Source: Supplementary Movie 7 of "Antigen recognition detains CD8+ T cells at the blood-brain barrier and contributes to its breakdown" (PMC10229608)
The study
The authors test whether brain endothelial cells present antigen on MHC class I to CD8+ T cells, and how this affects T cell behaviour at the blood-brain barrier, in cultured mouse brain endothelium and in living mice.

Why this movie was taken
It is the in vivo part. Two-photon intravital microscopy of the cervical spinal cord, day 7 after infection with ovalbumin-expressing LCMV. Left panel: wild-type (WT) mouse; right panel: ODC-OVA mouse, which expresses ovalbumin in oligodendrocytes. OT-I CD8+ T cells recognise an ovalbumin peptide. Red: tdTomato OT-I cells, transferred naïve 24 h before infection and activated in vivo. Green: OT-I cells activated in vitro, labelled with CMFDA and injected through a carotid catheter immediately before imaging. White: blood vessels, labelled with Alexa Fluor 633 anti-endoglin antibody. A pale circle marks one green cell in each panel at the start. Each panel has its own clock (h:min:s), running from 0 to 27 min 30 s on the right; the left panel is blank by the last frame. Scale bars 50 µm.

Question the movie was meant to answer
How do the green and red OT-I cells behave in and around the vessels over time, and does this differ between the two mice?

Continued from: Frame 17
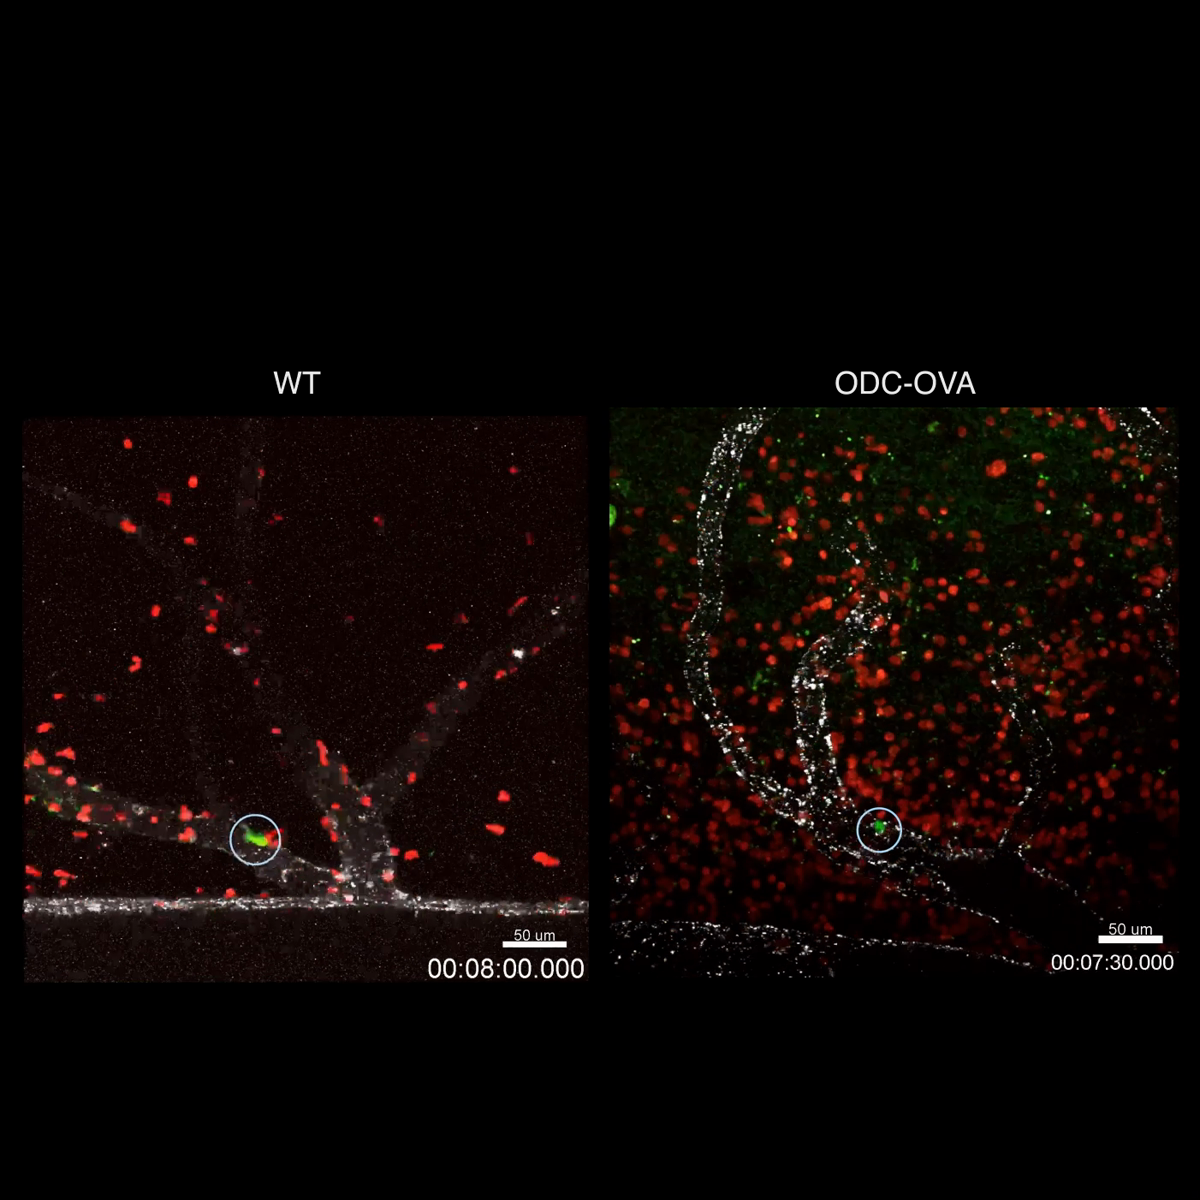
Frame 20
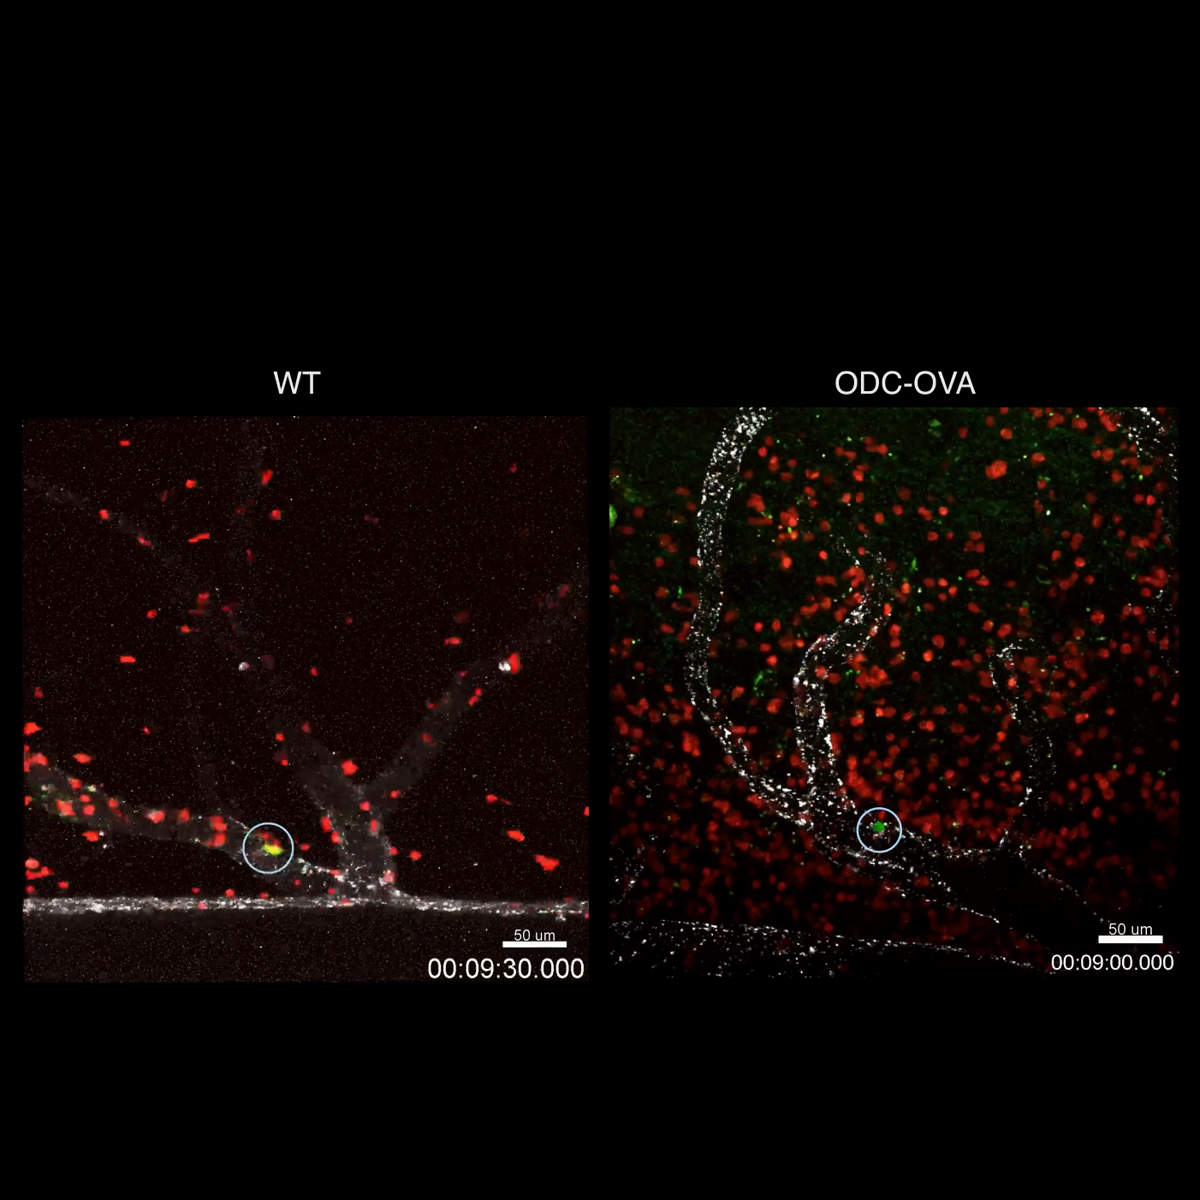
The WT CMFDA cell keeps creeping while tdTomato cells pass around it, so local traffic does not pin it down. Over 90 s it moves about 15 µm toward the vessel junction, roughly 13 µm of it in the first minute. It then slows while its visible area shrinks and comes to overlap tdTomato signal almost completely. Rounding, a neighbour lying over it or a change in depth would each look like this; early diapedesis cannot be excluded, but no crossing is visible. Several tdTomato cells seem to meet it, yet their arrangement changes every 30 s, which favours brief contacts over stable adhesion between T cells. Upstream, tdTomato cells spread out and advance along the same venule, some by roughly 20 µm.

In ODC-OVA, the CMFDA cell holds its junction through 9 min, and most tdTomato cells in the tissue keep their places. Along endoglin-labelled vessels, however, a tdTomato cell creeps about 10 µm toward that junction, and another moves a similar distance along a narrow side vessel. The WT cell alternates pauses and steps, whereas this CMFDA cell has not visibly resumed crawling, which suggests sustained arrest of this cell rather than of every cell on the endothelium.

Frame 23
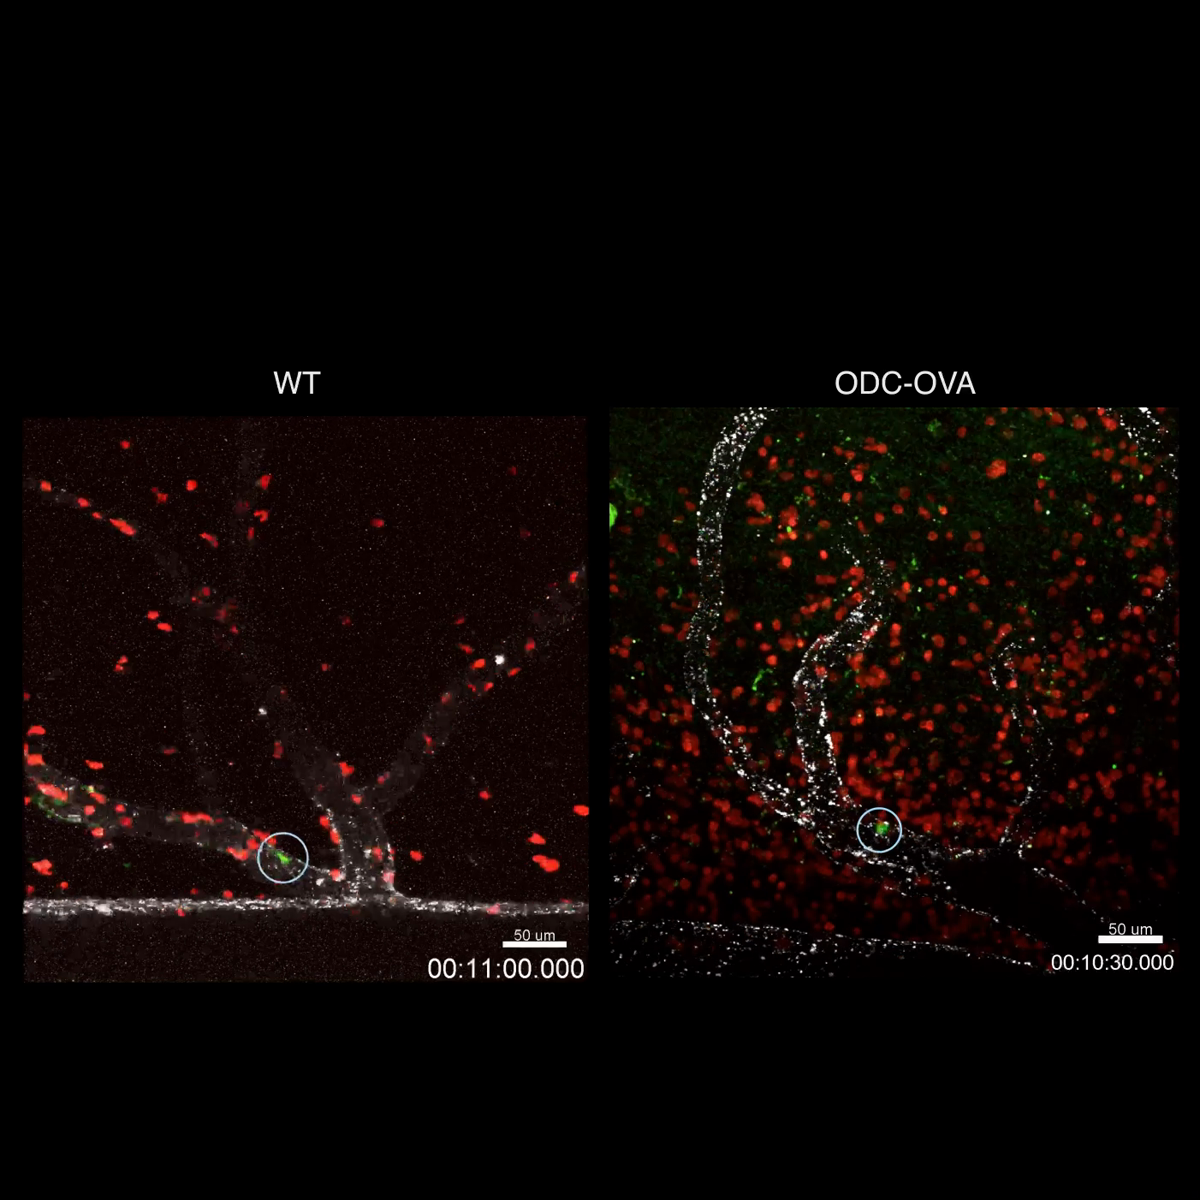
The WT CMFDA cell frees itself from its neighbours without leaving the vessel wall. It was almost wholly overlapped by tdTomato signal at 9 min 30 s, but by 10 min 30 s the two have separated and the tdTomato cell sits just behind it. This supports a neighbour alongside or at another depth, and argues against stable T cell–T cell adhesion. The CMFDA cell advances about 5 µm over the first minute, then another 5 µm toward the vessel junction in the last 30 s, becoming smaller, irregular and dimmer. Repolarisation or a change in depth would explain that, and early diapedesis remains possible, but its signal still lies within or along the venule outline. Several tdTomato cells close up behind it, while others upstream keep changing order.

In ODC-OVA, the CMFDA cell is also met by a neighbour: from 9 min 30 s tdTomato signal overlaps it and shifts across it, yet the CMFDA cell stays at its junction through 10 min 30 s. Upstream, tdTomato signal crawls about 20–25 µm along the vessel wall toward this junction, and another cell does so in a narrow side vessel. Most tissue tdTomato cells hold their places. Arrest of the CMFDA cell therefore coexists with crawling nearby, and its trigger is still not shown.

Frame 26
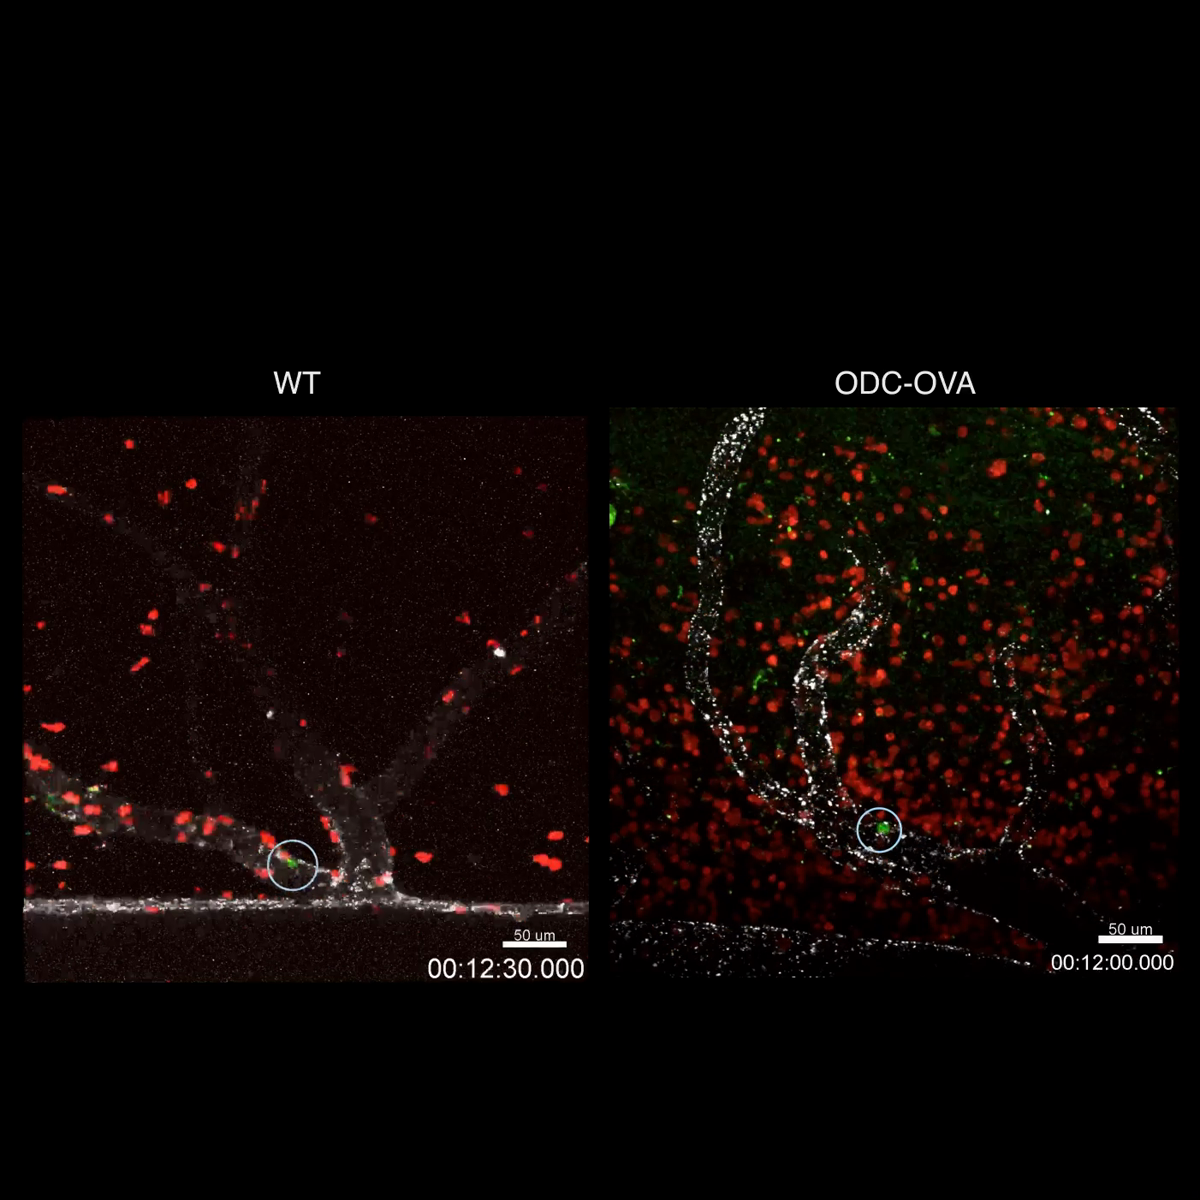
The WT CMFDA cell keeps crawling along the venule, now more slowly than some of its neighbours. It scarcely moves for 30 s while brightening again, then creeps about 6–8 µm toward the vessel junction. Because the small, dim form at 11 min was reversible, repolarisation or a brief depth change explains it better than diapedesis under way. By 12 min 30 s it looks compact and dimmer again, with one tdTomato cell overlapping its rear. Another tdTomato cell covers 20–25 µm along the opposite edge in 90 s, and the group upstream spreads out. These cells share a vessel segment but not a speed, which favours cell-by-cell differences in adhesion or motility. A tdTomato cell outside the venules also elongates and shifts slightly, so motility persists there too.

In ODC-OVA, the CMFDA cell holds its junction through 12 min, while the tdTomato signal overlapping it fades by 11 min 30 s, as expected of a passing neighbour. A tdTomato cell crawls about 25 µm along the vessel upstream of it, a speed of some 15 µm/min that matches the fastest WT crawlers. This endothelium therefore permits OT-I crawling, even as the tissue cells stay largely in place and the CMFDA cell stays arrested. The sequence now reaches 11:30 with it in place, in agreement with the earlier out-of-order image.

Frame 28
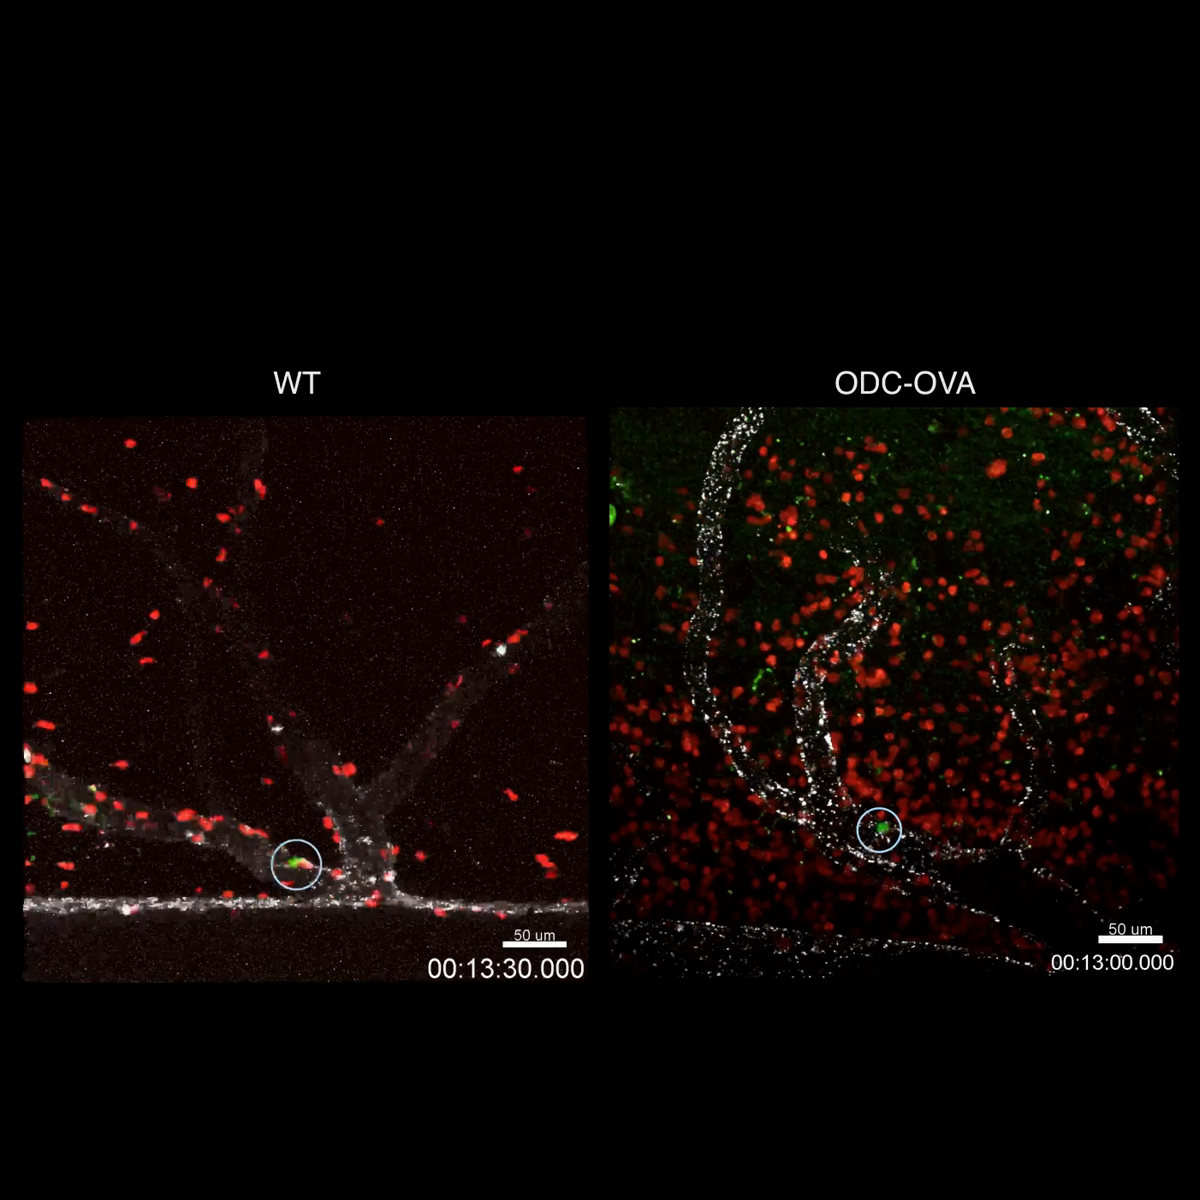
The WT CMFDA cell pauses again while a tdTomato cell overtakes it, so passage along this wall is open and the slowness belongs to the cell. At 12 min 30 s the tdTomato cell sits at its rear. It overlaps the CMFDA cell at 13 min and lies ahead by 13 min 30 s, a journey of about 15 µm toward the vessel junction. A second tdTomato cell covers a similar distance along the opposite edge. The CMFDA cell shifts only 2–3 µm while brightening and spreading again. Neighbours probably differ in integrin adhesion or actin-driven motility, and in vitro versus in vivo activation could contribute, but a single CMFDA track cannot test that. The clean separation after overlap again supports passing at slightly different depths or side by side, not lasting T cell–T cell contact.

In ODC-OVA, the CMFDA cell remains compact at its junction through 13 min, with most tdTomato cells in place. Its arrest continues, with no visible sign of crossing.

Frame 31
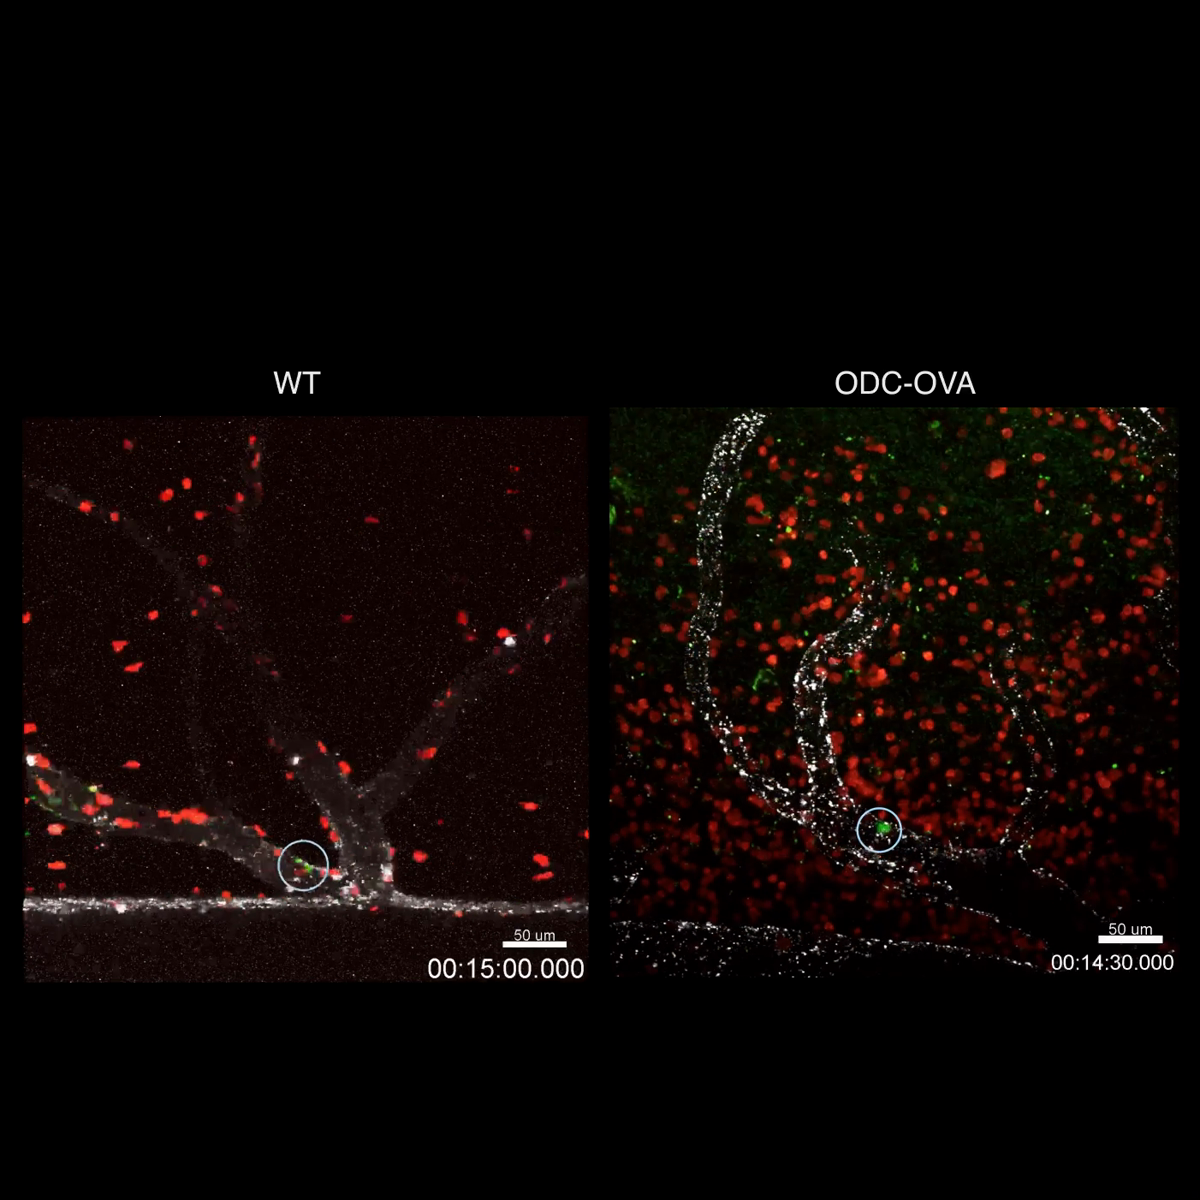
The WT CMFDA cell repeats its pause-and-step cycle, with reversible adhesion still the likeliest basis. It holds for about 30 s, advances roughly 4–5 µm toward the vessel junction by 14 min 30 s, then becomes thin, patchy and dim. An earlier dim phase reversed, so this probably reflects repolarisation or a depth change, although early diapedesis is not excluded. Upstream, tdTomato cells close into a nearly continuous file along one venule edge; they may be queueing, since earlier groups dispersed. Outside the venules, two tdTomato cells move about 10–13 µm the same way, one stretching before it rounds up, while a third close by stays put. That contrast points to active migration rather than tissue drift, and suggests cells in the cord tissue are also motile in WT.

In ODC-OVA, the CMFDA cell stays compact at its junction through 14 min 30 s, and most tdTomato cells keep their places, extending the arrest without revealing its trigger.

